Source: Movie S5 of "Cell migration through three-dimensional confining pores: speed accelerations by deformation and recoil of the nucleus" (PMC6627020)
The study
The authors film human HT1080 fibrosarcoma cells moving through collagen gels or microfabricated devices, measure nuclear position and outline over time, and test how nuclear stiffness relates to migration.

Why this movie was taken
The device offers pores of defined size. Cells express NLS-GFP (green, marks nuclei); grey transmitted light shows the PDMS pillars and cell bodies. The collagen-coated chamber is 5 µm high; gaps between pillars are 2 or 15 µm wide, giving 10 or 75 µm² cross-sections. Row labels read 75 (rectangular pillars) and 5 (round pillars); the text says 10 µm² for the small pores, and this mismatch is unexplained. Images are 4 or 5 min apart. Part one is an overview of about 9 h, clock in h:min. Part two is a closer view of about 1 h, with its own clock in min; its right panel shows the computed nuclear outline (black), centroids (blue) and track (red, one segment coloured cyan by the authors). Arrowheads mark example nuclei at pore centres. No scale bar is visible in the frames supplied.

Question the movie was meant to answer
How do the shape and speed of the nucleus behave as cells pass through pores of the two sizes?

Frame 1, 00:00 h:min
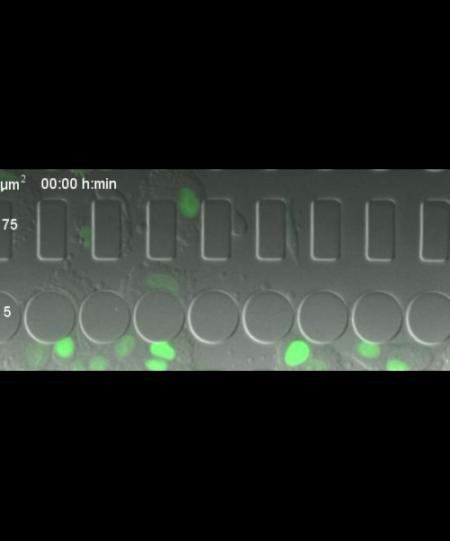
HT1080 cells crawl by extending actin-rich protrusions, gripping the collagen coat and using actomyosin force to bring the rear and nucleus along. Cytoplasm readily enters narrow gaps, but the nucleus, stiffened by its lamina and chromatin, is the bulkiest part to deform. In collagen gels these cells can enlarge pores with proteases; PDMS pillars cannot be digested, so a nucleus must fit or change shape. The 15 µm gaps should need little lateral squeezing, whereas the 2 µm gaps are far narrower than an interphase nucleus. The 5 µm ceiling probably flattens nuclei everywhere. NLS-GFP fills the nucleus, so its outline and position report deformation and speed; brightness differences between cells probably reflect expression level.

At the start, most nuclei crowd the side of the round pillars away from the wide gaps (called below the row), compact and round to oval, several close to small-pore entrances but none visibly threaded through one. A dim, elongated nucleus rests beyond this row, against a pillar's far side; it may have crossed earlier, but one frame cannot show that. In the wide gaps, one nucleus keeps a broad oval shape; a small, ragged, dim patch against another pillar wall looks too small for an intact nucleus and may be a fragment. Cell bodies and thin processes already extend among the pillars, while the space further along the rows remains sparsely occupied.

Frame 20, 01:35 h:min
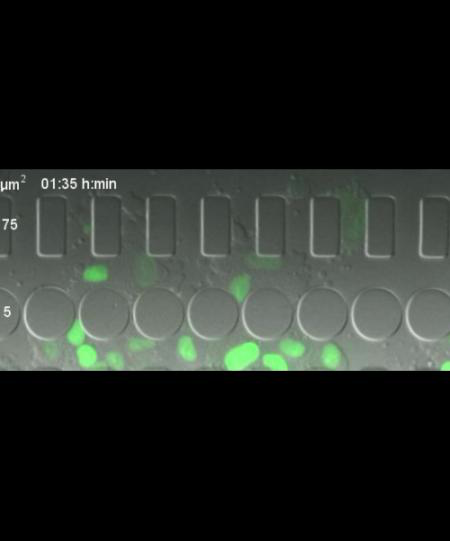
HT1080 nuclei that enter the small pores wait at the mouth and then pass suddenly. A bright nucleus tapers in at 00:25, is pinched into an hourglass at 00:30 (arrowhead 2) and already lies beyond by 00:35, having moved about 15 µm in 5 min after 6 µm in the step before (taking the wide gap as 15 µm); it is a compact oval from 00:40. A dim nucleus threaded through another pore at 00:30 (arrowhead 1) has left it by 00:35, when a dim nucleus appears beside the wide pillars. Lamina and chromatin evidently yielded and largely recovered, probably under actomyosin pull or push. Two others are held up: one below the row has kept a tapered tip in a pore from 01:05 to 01:35, and another has wedged in from the opposite side since about 00:50. That second nucleus had earlier cleared a wide gap within about 30 min while staying oval, so the delay comes with the narrow pore, and cells travel both ways.

Further along, a nucleus enters a small pore by 00:10. NLS-GFP spreads into the cytoplasm ahead by 00:35 while the nucleus is still held, and from 01:10 the cell lies beyond, filling a wide gap with diffuse signal and no distinct nucleus. Reporter leaking through a ruptured envelope fits best, though mitotic breakdown is not excluded.

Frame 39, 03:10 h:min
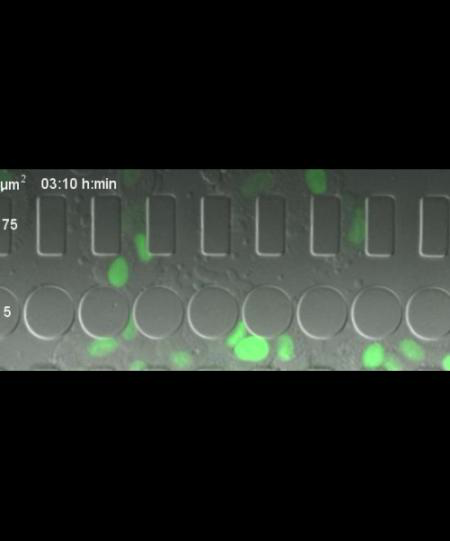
The HT1080 nucleus held below the row has forced its way through, probably rupturing its envelope as it did. Still tapered in the pore at 02:00, it loses its outline at 02:05, while NLS-GFP fills the ruffled cell body draped around the pillar. One compact nucleus reappears beyond by 02:15, then brightens through 02:55. Reporter spilling into cytoplasm and being re-imported after repair fits this best; in other studies ESCRT-III reseals such tears within minutes to hours (PMC9512039). A single recovered nucleus argues against mitosis.

The diffuse cell in the wide gap follows the same course: its signal gathers into one nucleus from 01:45 to 02:25, then abruptly spreads through the cell again at 02:30, although nothing squeezes it, and gathers once more by 03:05. The lit area widens as the nucleus dims, so reporter redistribution, probably a repeat rupture, fits better than focus.

The nucleus wedged from the opposite side instead backs out. It clears a wide gap between 02:05 and 02:40, oval at the centre (arrowhead 1), so this cell turned from the narrow route and took the open one without visible pinching. The nucleus that crossed first wanders between rows, then enters a wide gap, while two more nuclei probe small pores by 03:10.

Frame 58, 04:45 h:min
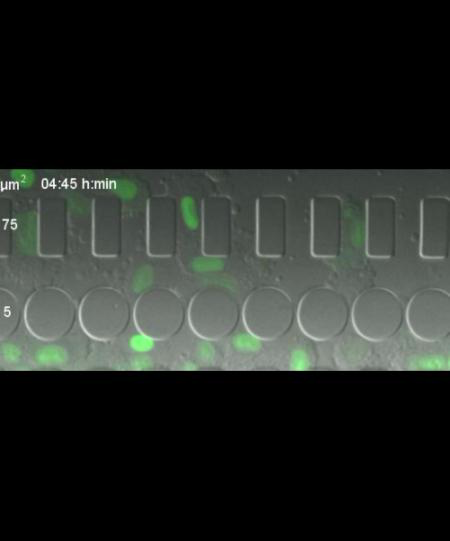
Two more HT1080 nuclei snap through small pores after long waits. One, held since about 03:05, is pinched at the pore centre at 03:30 (arrowhead 3) and out by 03:35, moving about 17 µm in 5 min after only 2 µm in the step before; faint NLS-GFP around it suggests at most a brief leak. It then slips partly back, its rear tapering into the pore mouth from 04:00 to 04:10, before it pulls free by 04:15 and has nearly crossed a wide gap by 04:45. The other, dim before and after, reaches the pore centre at 03:50 (arrowhead 4) and is out by 03:55, about 16 µm further on.

Squeezing alone does not set speed. Two nuclei descend a wide gap; the first moves about 19 µm between 03:45 and 03:50 without narrowing, as fast as the small-pore exits.

The nucleus that leaked at 02:05 enters a wide gap at 03:30 and loses its NLS-GFP again, diffuse at 03:35–03:40, then regains a clear outline by 03:50 and, with a tapered tip, exits by 04:45. The cell lingering in another wide gap likewise spreads its signal abruptly at 04:20. Both had crossed small pores, so an earlier tear reopening, perhaps under cytoskeletal pulling, is the likeliest cause; each earlier return of a single nucleus argues against mitosis.

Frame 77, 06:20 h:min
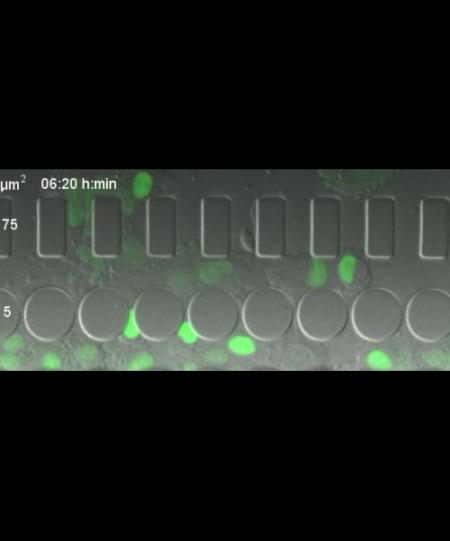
Two HT1080 cells move freely through the wide gaps, turning back on themselves. The nucleus that had slipped back into a small pore and freed itself clears its wide gap by 05:00, slips along the pillar row, enters the neighbouring gap by 05:30 and is leaving it by 05:50. A dimmer nucleus takes much the same loop behind it (arrowhead 2, 05:05), perhaps following a track or contact cue. The first nucleus becomes wedge-shaped against a pillar wall, so open gaps can still deform nuclei by contact, apparently without slowing them much.

The small pores still hold nuclei up. A dim, tapered nucleus stays in one from 05:30 to 06:10; by 06:15 the pore holds only a faint trail, and a diffuse patch of NLS-GFP lies beyond at 06:20, so it probably passed and leaked. A bright nucleus now occupies that entrance, and another is drawn to a point at a neighbouring pore, each with its bulk still outside.

The cell that had lost and regained its nuclear reporter in a wide gap recovers a compact nucleus by 05:15 and leaves the gap, but from 06:10 its NLS-GFP is again spread across a broad cell body. Another rupture of a weakened envelope fits this history; mitotic envelope breakdown and defocus remain possible.

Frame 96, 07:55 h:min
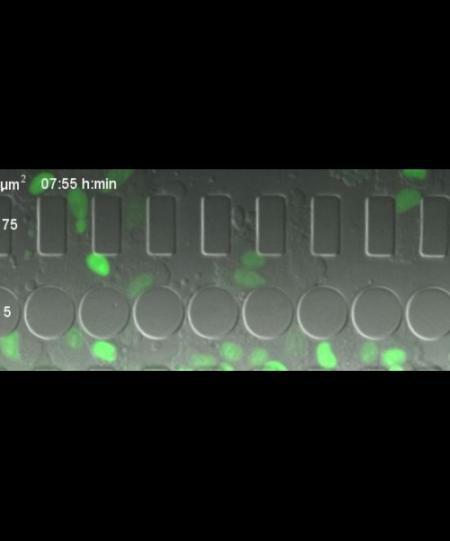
Pulling a tip into a small pore does not commit an HT1080 nucleus to crossing. Of the two bright nuclei lodged there, one is drawn out at the pore centre at 06:25 (arrowhead 5) and beyond it by 06:30, about 20 µm further on, long with a drawn-out end until 06:40. Its NLS-GFP keeps its brightness, so this passage gives no sign of rupture. The other seems to back out, lying rounded below the row. The crosser is oval by 06:50, returns to a small pore and keeps a tapered tip in it from about 07:05 to 07:30, then pulls away and heads for a wide gap by 07:55, suggesting that leading protrusions or pulling force shifted there. A dim nucleus outlined between the rows by 06:35 is probably the one that leaked through the neighbouring pore.

A pair of nuclei travels through a wide gap between about 06:35 and 07:10. Another pair does so later: the first, broadly oval at the centre at 07:40 (arrowhead 3), is out by 07:50, when the second is central (arrowhead 4); that one is near the exit by 07:55.

In another wide gap, diffuse NLS-GFP at 06:35 gathers into a bent nucleus by 06:45, perhaps resealing. That nucleus enters the gap by 07:15, and its hooked end becomes a small lobe trailing on a narrow neck, clearest at 07:55, possibly a bleb through weakened lamina. The diffuse cell seen at 06:20 yields no visible daughter pair, leaving its cause open.

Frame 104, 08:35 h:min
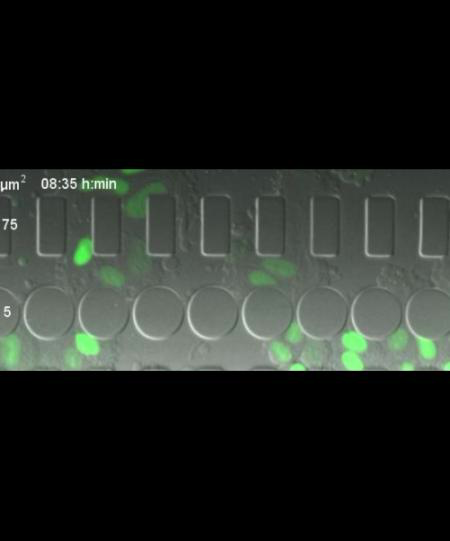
No HT1080 nucleus visibly completes a small-pore crossing in these 40 min; cells test these openings and mostly slide away. Between the rows, a dim nucleus points into a small pore at 08:00, then relaxes to an oval by 08:15 and moves along the row. One of two dim nuclei lingering further along dips a blunt tip into a pore at 08:05–08:10 and likewise moves on, and below the row a bright nucleus nears a pore at 08:10 and then slides past it, while a neighbour settles into another mouth by 08:30. Probably cytoplasm explores both routes, and the nucleus follows whichever protrusion grips best against least resistance.

The wide gaps still pass traffic. The bright nucleus that had given up on a small pore turns at a gap mouth and enters by 08:35, oval and aligned with the channel. The lobed nucleus leaves its gap with its lobe trailing until about 08:10–08:20, then lies compact beyond, so a stretched tail is as plausible as a bleb. Another nucleus bends around a pillar corner while entering, deformed by contact rather than squeezing.

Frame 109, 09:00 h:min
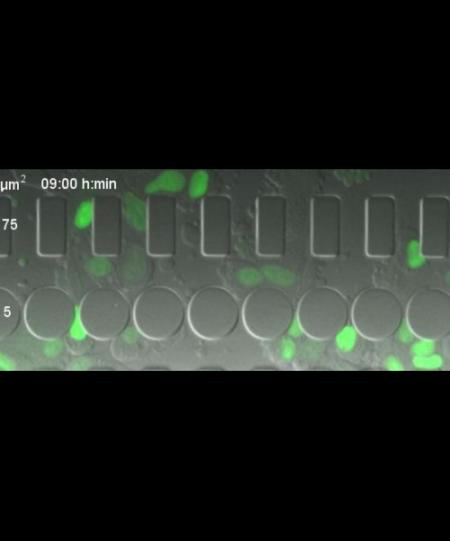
An HT1080 nucleus is being drawn steadily into a small pore while another crosses a wide gap almost unchanged. The bright nucleus below the row turns toward its pore by 08:40, tapers by 08:45, and by 09:00 is a teardrop with a thin neck between the pillars and its rounded bulk still outside. The narrow tip suggests lamina and chromatin yielding to forward pull, perhaps helped by rear contraction: a clear, bleb-like bulge appears behind the nucleus, though it could belong to a neighbouring cell. Faint NLS-GFP lies ahead of this pore from 08:40; it could be a slight leak, but it precedes the tight squeeze and cannot be assigned to this cell.

The nucleus in the wide gap advances less than about 3 µm per step until 08:45, then 4–7 µm, reaching the centre at 08:55 (arrowhead 5) and nearing the exit by 09:00, oval throughout. Open-gap speed therefore depends on the cell's own bursts of traction too.

Two other nuclei remain held at small-pore entrances. A nucleus arriving between the rows by 08:45 instead enters a wide gap by 09:00, while the nucleus that bent around a pillar now lies stretched along the wall.

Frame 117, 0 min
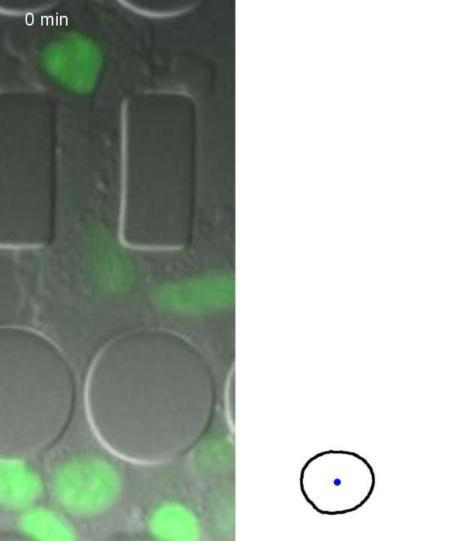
The movie now cuts to a closer view with its own clock, so nothing here continues from 09:00, and whether these cells appeared in the overview is unknown. The tracked HT1080 nucleus is uncompressed laterally and rests directly below a small pore, its outline nearly round and only slightly wider than long. Taking the wide gap as 15 µm, this nucleus spans roughly 14–17 µm, several times the 2 µm opening, so crossing will demand severe deformation of lamina and chromatin. Its mottled NLS-GFP probably shows nucleoli or dense chromatin, and its sharp edge argues for an intact envelope. This is the baseline for shape and speed; there is no track yet.

Neighbouring nuclei crowd the same side. Between the rows, a dim teardrop nucleus points its narrow end into a wide gap, either being pulled in or trailing a tail, while another is elongated along the row. Beyond the wide gap, an angular nucleus shows that shape varies outside pores too.

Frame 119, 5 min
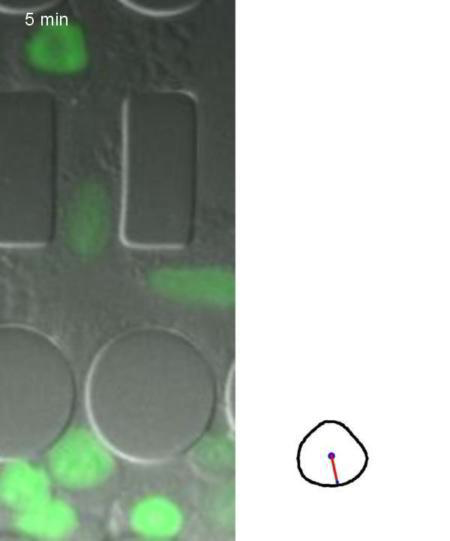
The tracked HT1080 nucleus is being drawn into the mouth of the small pore and has begun to take on the shape of that mouth. Its centroid advances about 6 µm in 5 min, roughly 1.2 µm/min if the wide gap is 15 µm. Its near-round outline becomes a rounded triangle, with a blunt apex pointing into the pore and a broad rear. The flanks now follow the converging pillar walls, so the lamina and chromatin are yielding at the front while the bulk, still about 15 µm wide, stays outside. Actomyosin pulling from a protrusion ahead, rear contraction or crowding neighbours could each supply the force. NLS-GFP stays sharply nuclear, so there is no sign of rupture.

The dim teardrop nucleus settles the earlier ambiguity: its narrow end was leading. It has moved about 10 µm, mostly into the wide gap, and is now a smooth oval aligned with the channel. It outpaces the tracked nucleus without being pinched.

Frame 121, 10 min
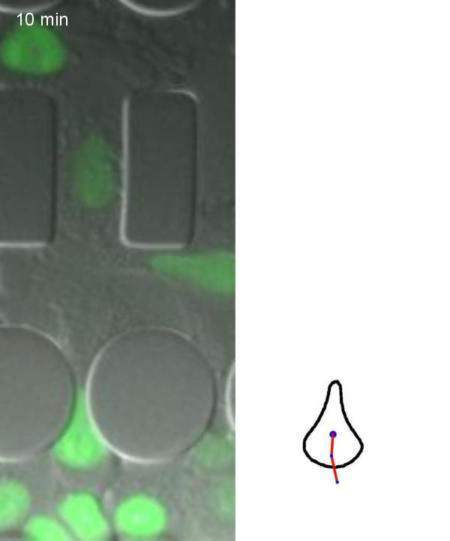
The HT1080 nucleus is now being stretched through its pore front first: its tip advances about 9 µm in 5 min, while its rear follows by only about 4 µm. It has become a teardrop, lengthening from roughly 15 to 20 µm, with a neck about 3 µm wide whose tip already lies some 4 µm beyond the narrowest point between the pillars. The lamina and chromatin are therefore yielding locally, while the rear, still about 13 µm wide, remains outside. The centroid slows only slightly, to about 1 µm/min, and the bulk has yet to meet the hardest squeeze.

The neighbouring nucleus behind has pulled away, which weakens the idea of pushing by the crowd. Actomyosin pulling from ahead or the cell's own rear contraction is more likely, though neither is visible. NLS-GFP does not spread ahead of the tip, so there is no sign of rupture.

The nucleus in the wide gap covers about 10 µm over the same interval, roughly twice as fast, and stays broadly oval with only a slightly pointed front.

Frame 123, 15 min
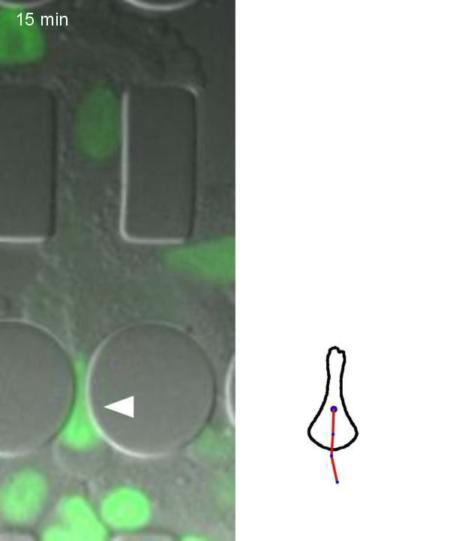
The HT1080 nucleus now has its front well beyond the narrowest point, and the rest is being drawn in behind it. Relative to the pillars, its tip advances about 6 µm but its rear only about 3 µm, so it stretches from about 20 to 24 µm while the rear narrows to about 11 µm. The neck is about 3 µm wide and the tip beyond it slightly wider, so lamina and chromatin are probably starting to re-expand past the squeeze. The centroid slows a little, to roughly 0.9 µm/min, and still lies about 3 µm short of the pore centre.

A clear, rounded cell rear now shows behind the nucleus, with neighbours standing apart. This favours the cell's own pulling or rear contraction over pushing by neighbours. A faint NLS-GFP haze, absent 5 min earlier, now spreads from the tip to both sides beyond the pore. It probably reports an envelope leak beginning while the bulk is still held, although another cell's dim signal is not excluded and the nucleus stays bright.

The wide-gap nucleus again covers about 10 µm, nearing the exit as a smooth oval.

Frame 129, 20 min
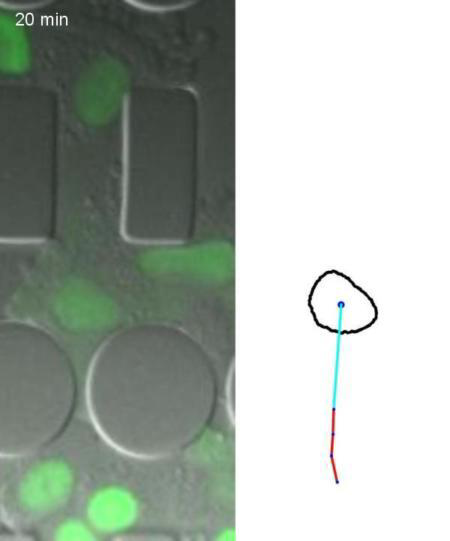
The HT1080 nucleus has snapped through the small pore, probably rupturing its envelope on the way. Its centroid jumps about 23 µm in 5 min, or roughly 4.6 µm/min, about five times its approach speed; this is the segment the authors drew in cyan. The slow part was deforming the bulk. Once the widest part passed the neck, resistance probably collapsed and stored tension, with recoil of lamina and chromatin, drew the nucleus out. It is already a rounded, slightly skewed shape, about 15 by 14 µm, close to its starting size.

Its NLS-GFP has dimmed sharply, while faint signal spreads through surrounding cytoplasm and back into the pore, where the cell's tail remains. Neighbours stay bright, so bleaching or general defocus is unlikely. Leakage fits best, and the haze at 15 min may have been its beginning.

The wide-gap nucleus covers only about 7 µm as it exits, still oval and without comparable dimming.

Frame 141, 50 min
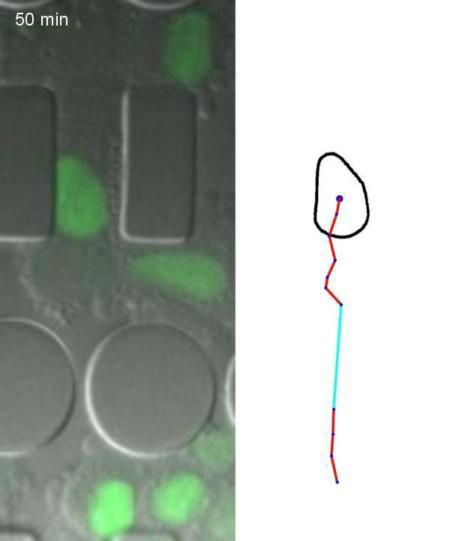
The HT1080 nucleus appears to be recovering from its rupture while its cell moves into a wide gap. NLS-GFP brightens inside the nucleus from about 25 min as the cytoplasmic haze fades, becoming barely visible by 45–50 min. That opposite change strengthens the case for leakage followed by resealing and re-import; refocusing alone would not readily clear the cytoplasm.

The fast passage was a brief burst: the centroid now moves at only about 0.5–1.1 µm/min, much like its approach to the small pore. The snap therefore probably reflects release from confinement rather than lastingly faster traction.

The nucleus is not permanently rounded either. It points toward the wide gap by 25 min, is dented by the pillar corner at 40 min, then loses the dent and lies flat along the wall, about 18 by 12 µm, at 50 min. Its soft shape follows local contact, without a narrow neck or renewed leakage. The earlier wide-gap nucleus leaves its channel and drifts around the pillar end, still elongated.

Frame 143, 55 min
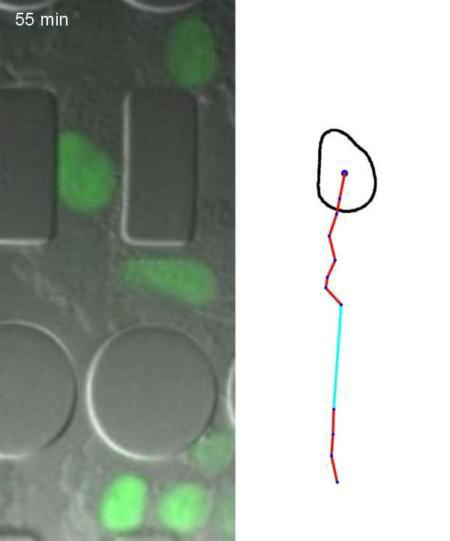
The HT1080 nucleus that ruptured in the small pore is now about at the centre of a wide gap, so the same nucleus can be compared in both openings. Allowing for a small shift of the pillars, it advances about 6 µm in 5 min, roughly 1.2 µm/min. That matches its early approach to the small pore, with none of the burst seen on leaving it. This fits the idea that the jump was a release of strain, while ordinary traction sets the pace here.

The nucleus is about 18 by 13 µm, with one side moulded flat against the pillar wall and its front narrower than its rear. It has widened slightly since 50 min and has no neck, so the channel shapes it without compressing it from both sides. NLS-GFP stays nuclear with no visible haze, as expected if the envelope has resealed.

Behind it, another nucleus flattens along the pillar's end and shifts about 2 µm toward the same gap. It may be following, though one step cannot show that. The bright nuclei beyond the small pores have not entered them.

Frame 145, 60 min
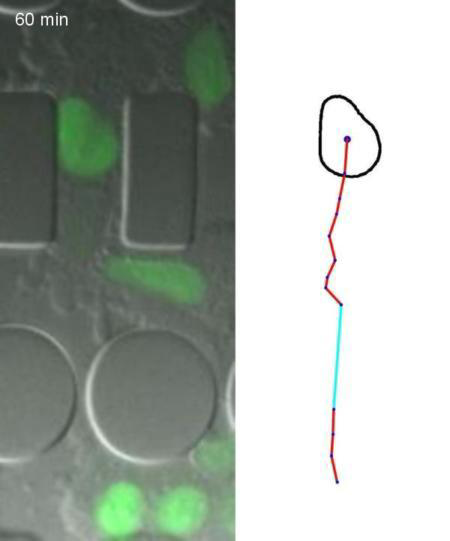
The tracked HT1080 nucleus speeds up modestly through the wide gap, with no snap. Allowing for pillar drift, its centroid advances about 8–9 µm in 5 min, roughly 1.7 µm/min against 1.2 before, and its front is near the exit. Its outline hardly changes, at about 18 by 14 µm: one side stays flat on the wall, and the broad rear nearly spans the channel. With little deformation to store and release, its own traction probably sets this pace. The small pore gave a teardrop, slow entry and a 4.6 µm/min burst, although one nucleus cannot establish a rule. NLS-GFP remains concentrated in the nucleus; a very faint haze behind it cannot be assigned to a cell or to renewed leakage.

The follower stretches to about 23 µm along the pillar end, its tapered tip advancing about 4 µm toward the gap, which strengthens the case that it is following. Beyond the row, another nucleus narrows and slides around a pillar corner toward the neighbouring gap, in the opposite direction. The two bright nuclei remain outside the small pores.

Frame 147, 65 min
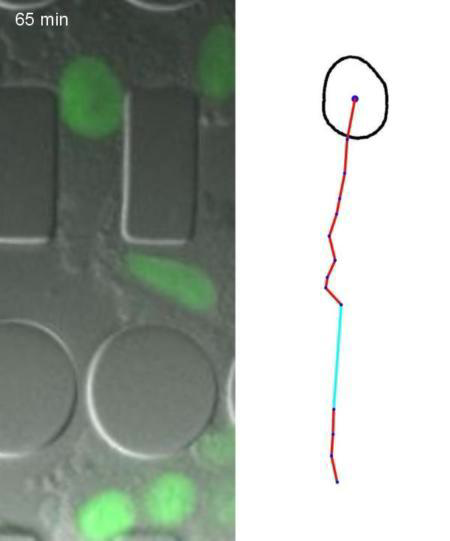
The tracked HT1080 nucleus is leaving the wide gap at the same pace it crossed it, so this exit brings no recoil burst. Allowing for pillar drift, its centroid advances about 8 µm in 5 min, roughly 1.6 µm/min, and its front half now lies beyond the pillar ends. As it clears the wall, the flat side and narrow front round out into a broad oval, still about 18–19 µm long but slightly wider, near 15 µm. The lamina and chromatin probably relaxed here from mild wall contact, with too little stored strain to propel the nucleus as it left the small pore. NLS-GFP remains nuclear and the faint haze behind it is gone, giving no support for renewed leakage.

The supposed follower instead withdraws its tapered tip about 5 µm from the gap and shifts back along the pillar end, so my earlier reading of following is weakened. The nucleus at the far pillar corner also fails to enter its gap. The two bright nuclei shift a few micrometres, still outside the small pores.

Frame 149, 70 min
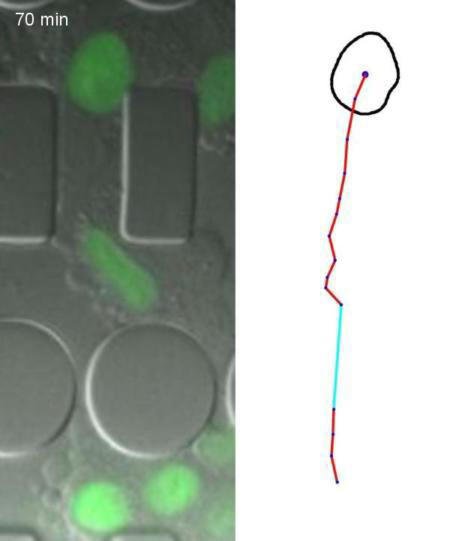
The tracked HT1080 nucleus slows and turns as it leaves the wide gap, again without a recoil burst. Its centroid moves about 6 µm in 5 min, roughly 1.2 µm/min against 1.6 before, and veers toward one pillar end, where the corner now dents its flank. The lamina is probably yielding to local contact as the cell pulls sideways; the nucleus otherwise stays about 18 by 15 µm, with its rear still just inside the gap. NLS-GFP remains nuclear, so this mild indentation shows no sign of rupture.

The follower reverses its retreat: it swings round, moves about 12 µm and puts its narrow end roughly 3 µm into the gap. Following is plausible again, so my doubt at 65 min was premature, though a shared cue has not been demonstrated. The nucleus at the far pillar corner likewise now enters its gap in the opposite direction. Both had hesitated, probably while protrusions competed. The two bright nuclei remain outside the small pores.

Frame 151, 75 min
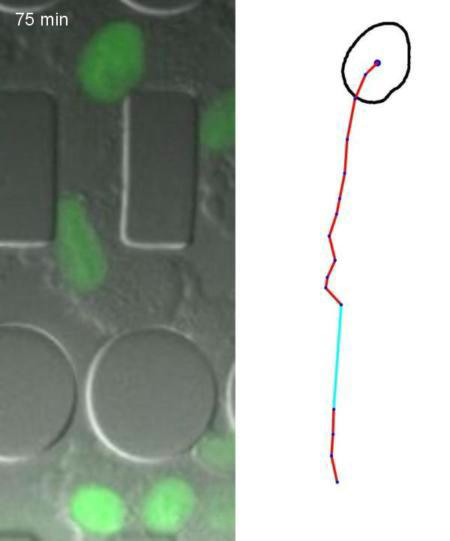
The tracked HT1080 nucleus is slowing further as it clears the wide gap, still without a recoil burst. Allowing for pillar drift, its centroid moves about 4–5 µm in 5 min, roughly 0.9 µm/min, and keeps veering over the pillar end. The corner's dent has shifted from its flank toward its rear and become shallower, so the lamina yields only where the pillar touches and recovers as contact moves on. The nucleus stays about 18 by 14 µm and NLS-GFP remains nuclear.

The follower now commits, moving about 10 µm (2 µm/min) and swinging into line with the channel, with its tip roughly 12 µm inside. Its narrow front hugs one wall while the broader rear trails, and open space remains beside it; this taper probably reflects cytoskeletal pulling and wall contact rather than squeezing. That strengthens the case for following. The opposing nucleus advances about 5 µm into its own gap. The two bright nuclei stay outside the small pores, one shifting slightly away.

